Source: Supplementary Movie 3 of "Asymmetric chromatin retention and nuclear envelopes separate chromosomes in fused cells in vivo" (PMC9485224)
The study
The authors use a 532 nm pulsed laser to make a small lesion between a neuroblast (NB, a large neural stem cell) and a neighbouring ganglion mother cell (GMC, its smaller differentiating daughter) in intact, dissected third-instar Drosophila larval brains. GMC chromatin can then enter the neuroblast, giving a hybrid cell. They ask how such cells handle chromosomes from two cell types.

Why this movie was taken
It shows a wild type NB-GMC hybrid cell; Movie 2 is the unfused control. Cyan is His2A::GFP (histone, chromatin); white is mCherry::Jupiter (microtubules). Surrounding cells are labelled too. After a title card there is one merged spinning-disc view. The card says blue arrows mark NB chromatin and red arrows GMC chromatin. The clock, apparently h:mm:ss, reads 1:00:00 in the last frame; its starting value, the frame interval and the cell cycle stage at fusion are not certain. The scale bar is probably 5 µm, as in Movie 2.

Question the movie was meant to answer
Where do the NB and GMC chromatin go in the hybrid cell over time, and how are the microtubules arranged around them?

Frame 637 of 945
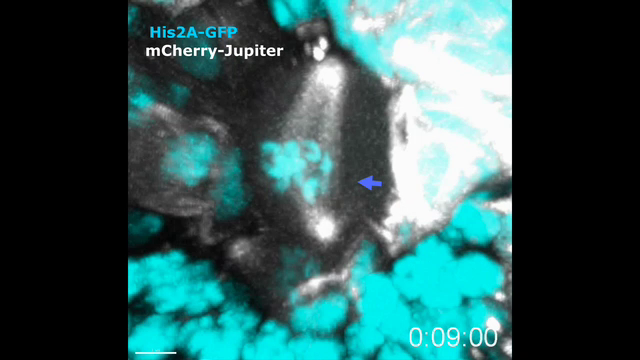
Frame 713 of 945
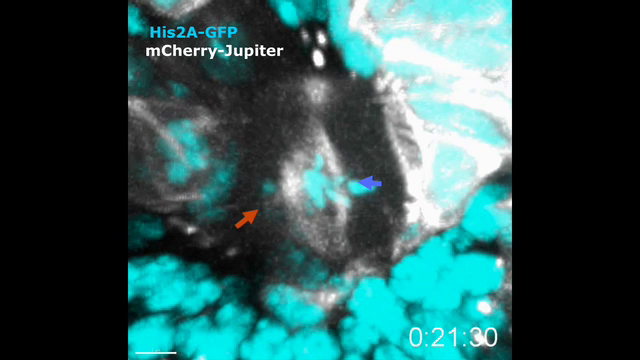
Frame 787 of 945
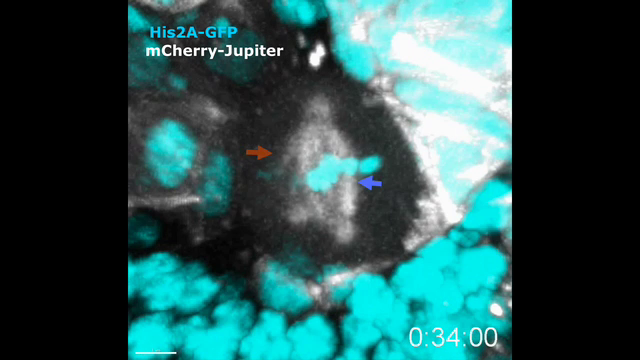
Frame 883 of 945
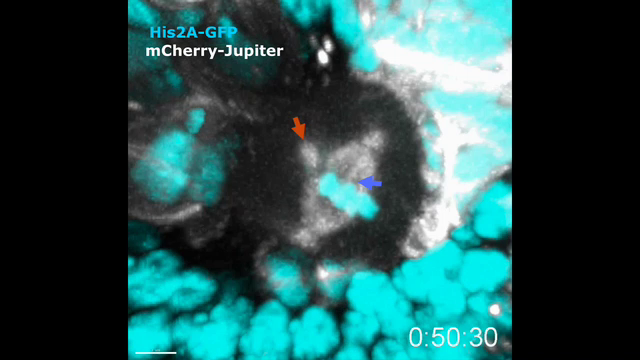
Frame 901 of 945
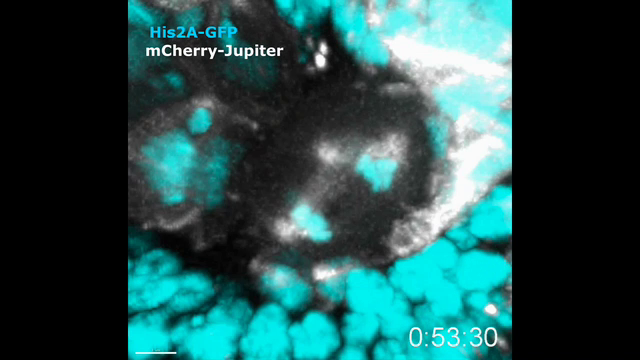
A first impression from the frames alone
Mitosis lasts about 46 minutes from envelope opening to anaphase, then ends in an abrupt, balanced split. Seen: the histone pool disperses by 6:00 and the plate parts at about 52:30. The neuroblast plate is recognisable from about 32:00, so some 20 minutes pass with most neuroblast chromosomes apparently aligned. The notes give about seven minutes for the unfused control. Inference: the shared checkpoint probably senses GMC kinetochores or the off-spindle neuroblast chromosomes. Laser damage could also contribute.

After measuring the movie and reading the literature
One fused fly stem cell stalls in mitosis
In one filmed cell, a fly neural stem cell fused to its daughter took about 46 minutes, rather than the usual seven or so, to start separating its chromosomes; the cause was not tested, and two other fused cells took only about 12 to 14 minutes.

What caused the delay is untested: this cell has no checkpoint reporter, and I found no lesion-only control or checkpoint mutant hybrid. The duration itself is sound, in one cell.

The haze of unbound histone that marks an intact neuroblast (NB) nucleus is present at 5:30 and gone at 6:00. The plate is single at 52:00, parting at 52:30 and two masses at 53:00. That is about 46.5 min. The clock runs evenly. The one unfused neuroblast in Movie 2 takes about 7 min, as published for wild type.

The NB chromosomes gather by about 13-17 min, but never as tightly as later. At about 14:30-16:00 a small second spindle with dim GMC chromatin appears and joins the first. The NB mass then widens, most at about 23-25 min, and forms a tight plate from 32 min. It waits 20 min. NB chromosomes reach beyond the spindle edge at 21-31 min, but just as far at 32-41 min, so that measure does not show that displacement was corrected. The split is as quick as the control's and roughly even for NB chromatin; faint GMC material trails between the poles.

The delay is in 1 of 3 hybrids timed from movies. The other two divide about 12-14 min after breakdown, so fusion or a second chromosome set alone does not produce it.

Figs 1b and 7a show what looks like this cell, with breakdown at 0:00 and separated chromatids at 47:00, without comment that I found. Outliers in Fig. 1d and 1e (about 26.5 and 19 min) would fit it, but Fig. 1f has no value above about 15.5 min, or 8 min for interphase fusions. The plotted maxima cannot sum to 46.5 min. The cell therefore seems absent from, or dated differently in, that plot. This is inferred from points read by eye; the raw data files and Supplementary Figs 3 and 5 were not seen.

A sustained checkpoint is the best guess, at about 55%. In other hybrids Mad2 leaves before anaphase in 7 of 7, and in one shown a GMC focus outlasts the NB focus. Light or laser damage (about 22%) and slow cyclin B destruction, known in aurA neuroblasts (about 17%), remain open. Late GMC entry explains only 8-10 min.

Verdict: a confirmed single-cell delay of a known kind, readable in the source figure but not discussed there. Next: look for this cell in Supplementary Data 2, and image Mad2 in hybrids whose GMC enters mitosis late.

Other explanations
1. Laser or imaging damage slows mitosis (about 22%). For: one cell, 30 s imaging, no lesion-only control found; the authors concede possible 'unintended damage'. Against: 2 of 2 other timed lasered hybrids divide in about 12-14 min; brightness is stable; the split has normal speed. None of these excludes damage in this cell.
2. Checkpoint-independent delay, e.g. slow cyclin B destruction, as in aurA mutant neuroblasts (about 17%). For: about 20 min with a tight NB plate. Against: in aurA the lag from Mad2 loss to anaphase was only about 5.75 min. No cyclin B marker here.
3. Late GMC entry simply resets the clock (about 4%). The GMC spindle appears about 8-10 min after NB NEB, yet anaphase comes some 37-38 min later, so it explains only part.
4. Clock, splice or display artefact (about 2%). Steps are regular, and Fig. 1b prints what looks like the same cell with NEB at 0:00 and separated chromatids at 47:00.

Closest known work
PMC9485224 (source; opened) is nearest: what looks like the same cell with stamps, and Mad2 in other hybrids. It reports no significant delay for NB chromatin and does not discuss this outlier. Left as new: only the explicit 46.5 min measurement of this one cell, and its apparent absence from Fig. 1f.
PMC4660220 (opened, passages): neuroblasts exit mitosis about 6-7 min after NEB in wild type and about 20 min in aurA hypomorphs; Mad2 disappears but cyclin B loss is slow. Same cell type and readout; a mutation, not fusion.
PMC4058087 (not opened, abstract in search): cenp-meta mutant neuroblasts show a mitotic delay; no second spindle.
PMC6602339 (not opened, abstract in search): binucleate yeast zygotes used to ask where checkpoint signals act; closed mitosis.
Work by Rieder, Sluder and others on vertebrate cells with two spindles is discussed in the peer review file but was not found in open searches and not read.

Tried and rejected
Neighbouring cell at upper left as an unfused internal control: a bright bar appears at about 7-29 min but the nuclear haze persists, so it may be overlap or drift. Off-spindle distance as a test of displaced NB chromosomes: positive at 21-31 min but equally positive at 32-41 min, so not decisive. Spindle edge after about 41 min: cut by the crop window. Scale-bar reading failed on the main movie. First daughter mask failed from 55 min; replaced by a check. Merged-view cyan areas are affected by overlapping white microtubules and are not used. Control-plate segmentation jumped in several frames; only frames 232-236 are cited.

